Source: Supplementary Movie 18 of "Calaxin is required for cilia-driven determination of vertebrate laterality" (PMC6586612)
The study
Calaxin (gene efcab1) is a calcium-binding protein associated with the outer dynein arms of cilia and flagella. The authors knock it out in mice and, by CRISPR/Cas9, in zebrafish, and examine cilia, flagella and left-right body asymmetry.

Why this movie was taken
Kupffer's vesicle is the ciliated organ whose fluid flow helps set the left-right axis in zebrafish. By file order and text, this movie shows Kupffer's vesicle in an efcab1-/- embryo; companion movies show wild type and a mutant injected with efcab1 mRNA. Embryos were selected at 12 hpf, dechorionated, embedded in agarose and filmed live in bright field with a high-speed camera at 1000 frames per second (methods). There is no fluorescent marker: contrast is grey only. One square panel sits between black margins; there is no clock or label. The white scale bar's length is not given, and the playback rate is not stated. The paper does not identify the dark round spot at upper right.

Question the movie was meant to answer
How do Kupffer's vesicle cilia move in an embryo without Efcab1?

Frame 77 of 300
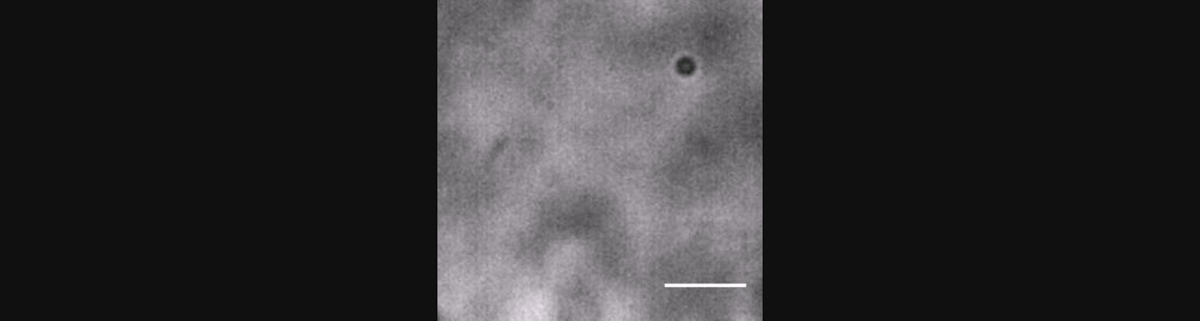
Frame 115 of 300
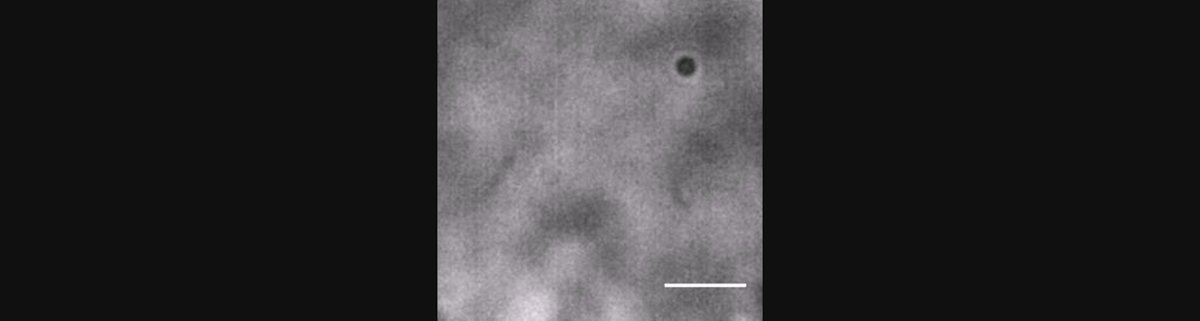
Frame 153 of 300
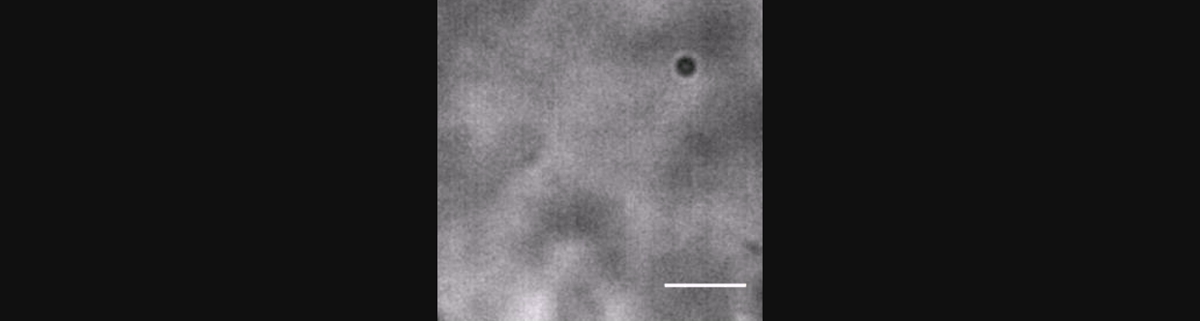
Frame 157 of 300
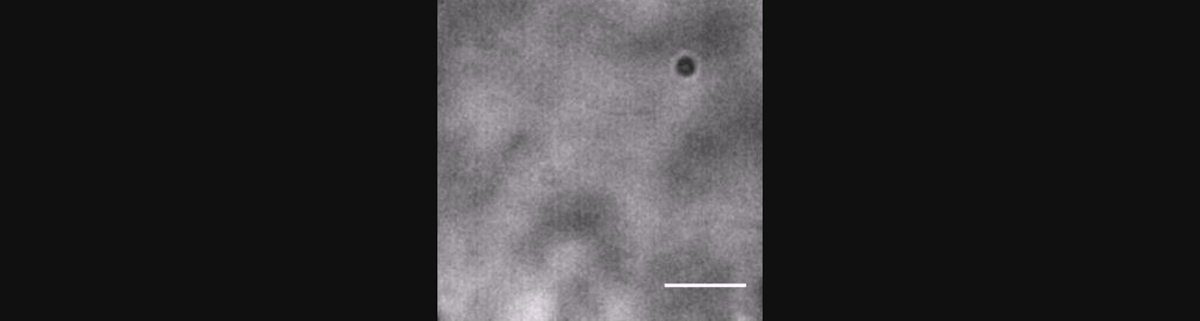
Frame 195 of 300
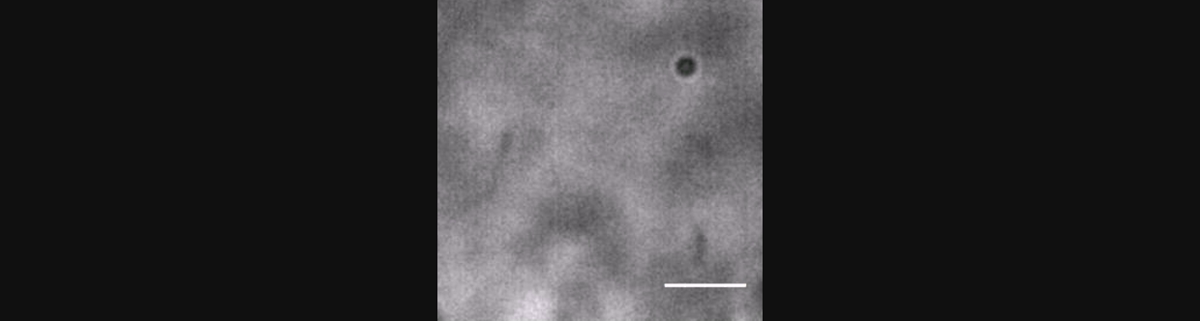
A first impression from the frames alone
The reversing spell has a rhythm: one out-and-back swing takes about two rotation periods. The notes treat the first cilium as having no repeating period, but the contact sheets suggest order. Similar upright or right-leaning counterclockwise poses appear near frames 77, 160 and 230, and the clockwise return passes through similar poses near frames 112 and 192. That puts one full swing at about 70-82 frames. In uninterrupted circling, matching poses recur after about 43-45 frames (26 to about 71, and 231 to 274). The direction alternates counterclockwise, clockwise, counterclockwise, clockwise, then circling resumes. One reading, which is inference, is that each sweep still takes roughly one motor cycle and what alternates is the order in which doublets are engaged. That would be a second, quasi-periodic beating mode, different from random stalling. Only about two swings are available.

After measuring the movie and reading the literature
Mutant cilium reverses; its rhythm is not established
In a zebrafish embryo lacking calaxin, one of two visible cilia switches four times between turning counterclockwise and clockwise, with two overlapping out-and-back swings of about 80 ms, but the evenness depends on how it is measured and the other cilium reverses at different intervals, so no rhythm or second beating mode is established.

First the missing tests. The claimed rhythm needs many swings, many mutant cilia and a face-on rescue control. The movie offers two overlapping swings in 1 of 2 mutant cilia, from one embryo, and the rescue cilia are edge-on. The test that could be run, the second cilium, did not show the rhythm.

Kupffer's vesicle cilia should whirl in one direction. Here the first cilium circles counterclockwise, turns clockwise near frame 95, back near 131, clockwise near 175 and back near 210, then circles again. A centre-free measure of path direction agrees to within about 9 frames. Similar poses are passed in opposite orders, so projection does not explain it. The one face-on wild-type cilium makes 12.5 turns without reversing, and when its movie was replayed with four planted time flips the tracker found all four.

The reader's numbers also hold: swings of 80 and 79 frames by angle, 92 and 81 by tangent, recurrences at 71-81, against 45-46 frames per turn. The ratio is usually about 1.7.

The interpretation does not follow. The evenness depends on where the orbit centre is put: interval CV has median 0.29 and ranges 0.07-0.48, though it is 0.13 when only large reversals count. With the best centre, such evenness has probability 0.014 for memoryless reversals and up to 0.17 otherwise; the spell was chosen after inspection. Sweeps differ in arc (0.66, 1.0, 0.88 turn), turning point and speed. Because each arc is not far from one turn, a sweep lasting about one rotation is expected without a separate clock.

The second cilium turns clockwise about 1.7 turns, then counterclockwise for about 115-130 frames in most centre choices. It also gives one 72-frame swing by tangent, beside 158 and 183, and its end is sometimes out of view, so it argues against a general rule without settling it. Which doublets are engaged cannot be seen.

The source paper reports irregular cycles and plots an irregular kymograph; its supplement adds no Kupffer's vesicle motility. Related zebrafish papers describe slow, irregular or quiescent cilia, and partial outer-arm loss in sperm, without timing reversals in the passages read. Irregular drive from weakened outer arms is an inference.

In short: reversals are seen in one mutant cilium; the rhythm and second mode are not supported.

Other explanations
1. True quasi-periodic back-and-forth mode (the reader's reading), about 12%. For: swings 80 and 79 by angle; CV 0.13. Against: two overlapping swings in 1 of 2 cilia, CV up to 0.48 with other centres, unequal arcs and turning points.
2. Mechanical or flow disturbance from neighbouring or out-of-focus objects, about 8%: the two sweep areas do not overlap, but objects out of focus cannot be excluded. Not testable here.
3. Projection artefact of a fixed tilted cone, about 3%: cilium 1 passes similar poses in opposite orders (CCW 77-81, 157-161, 229-233; CW 109-113, 191-195).
4. Tracking artefact, about 2% for the reversals of cilium 1: planted reversals are recovered exactly, no false ones appear in WT beyond a 7-frame blip in 1 of 49 centres. The exact timing, however, does depend on the centre.
A separate proposal, alternating order of doublet engagement, cannot be tested in bright field: tip position does not show which dyneins work.

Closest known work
Nearest opened: PMC6586612 (source, passages opened): same mutant and movie, irregular KV cilia. Left as new: only the frame-timed direction reversals of one cilium, not a rhythm.
PMC11178939 (passages opened): calaxin-/- KV cilia irregular or quiescent, rescued by WT and Ca-binding-deficient E130A mRNA; no reversal timing in passages read.
PMC10139691 (passages opened): reuses the calaxin data; armc4-/- KV cilia slower, irregular or immotile; calaxin loss gives partial outer-arm loss in sperm; no direction or swing timing in passages read.
PMC6008050 (passages opened): PIH mutants, KV cilia classed rotating, irregular or immotile.
PMC8048621 and PMC7817014 (search openings only, not opened): physics of planar versus helical beating; CFAP53 and dynein docking.
Their movies were not viewed. Searches for reversing nodal/KV cilia showed none with a swing period; absence is limited to this search.

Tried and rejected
Autocorrelation: 0.32 near 80-85 frames on a 136-frame spell, too short to count. Interval simulation: 0.014-0.17 by assumption, and uses only the best-fit centre, so it decides little. Kymograph match: inconclusive. Direction tracking in edge-on WT/rescue cilia: many false reversals, often about 8-12 frames apart, discarded. Mouse Movie 16: bead flow. Could not be run: longer recordings, more face-on mutant cilia, face-on rescue cilia.

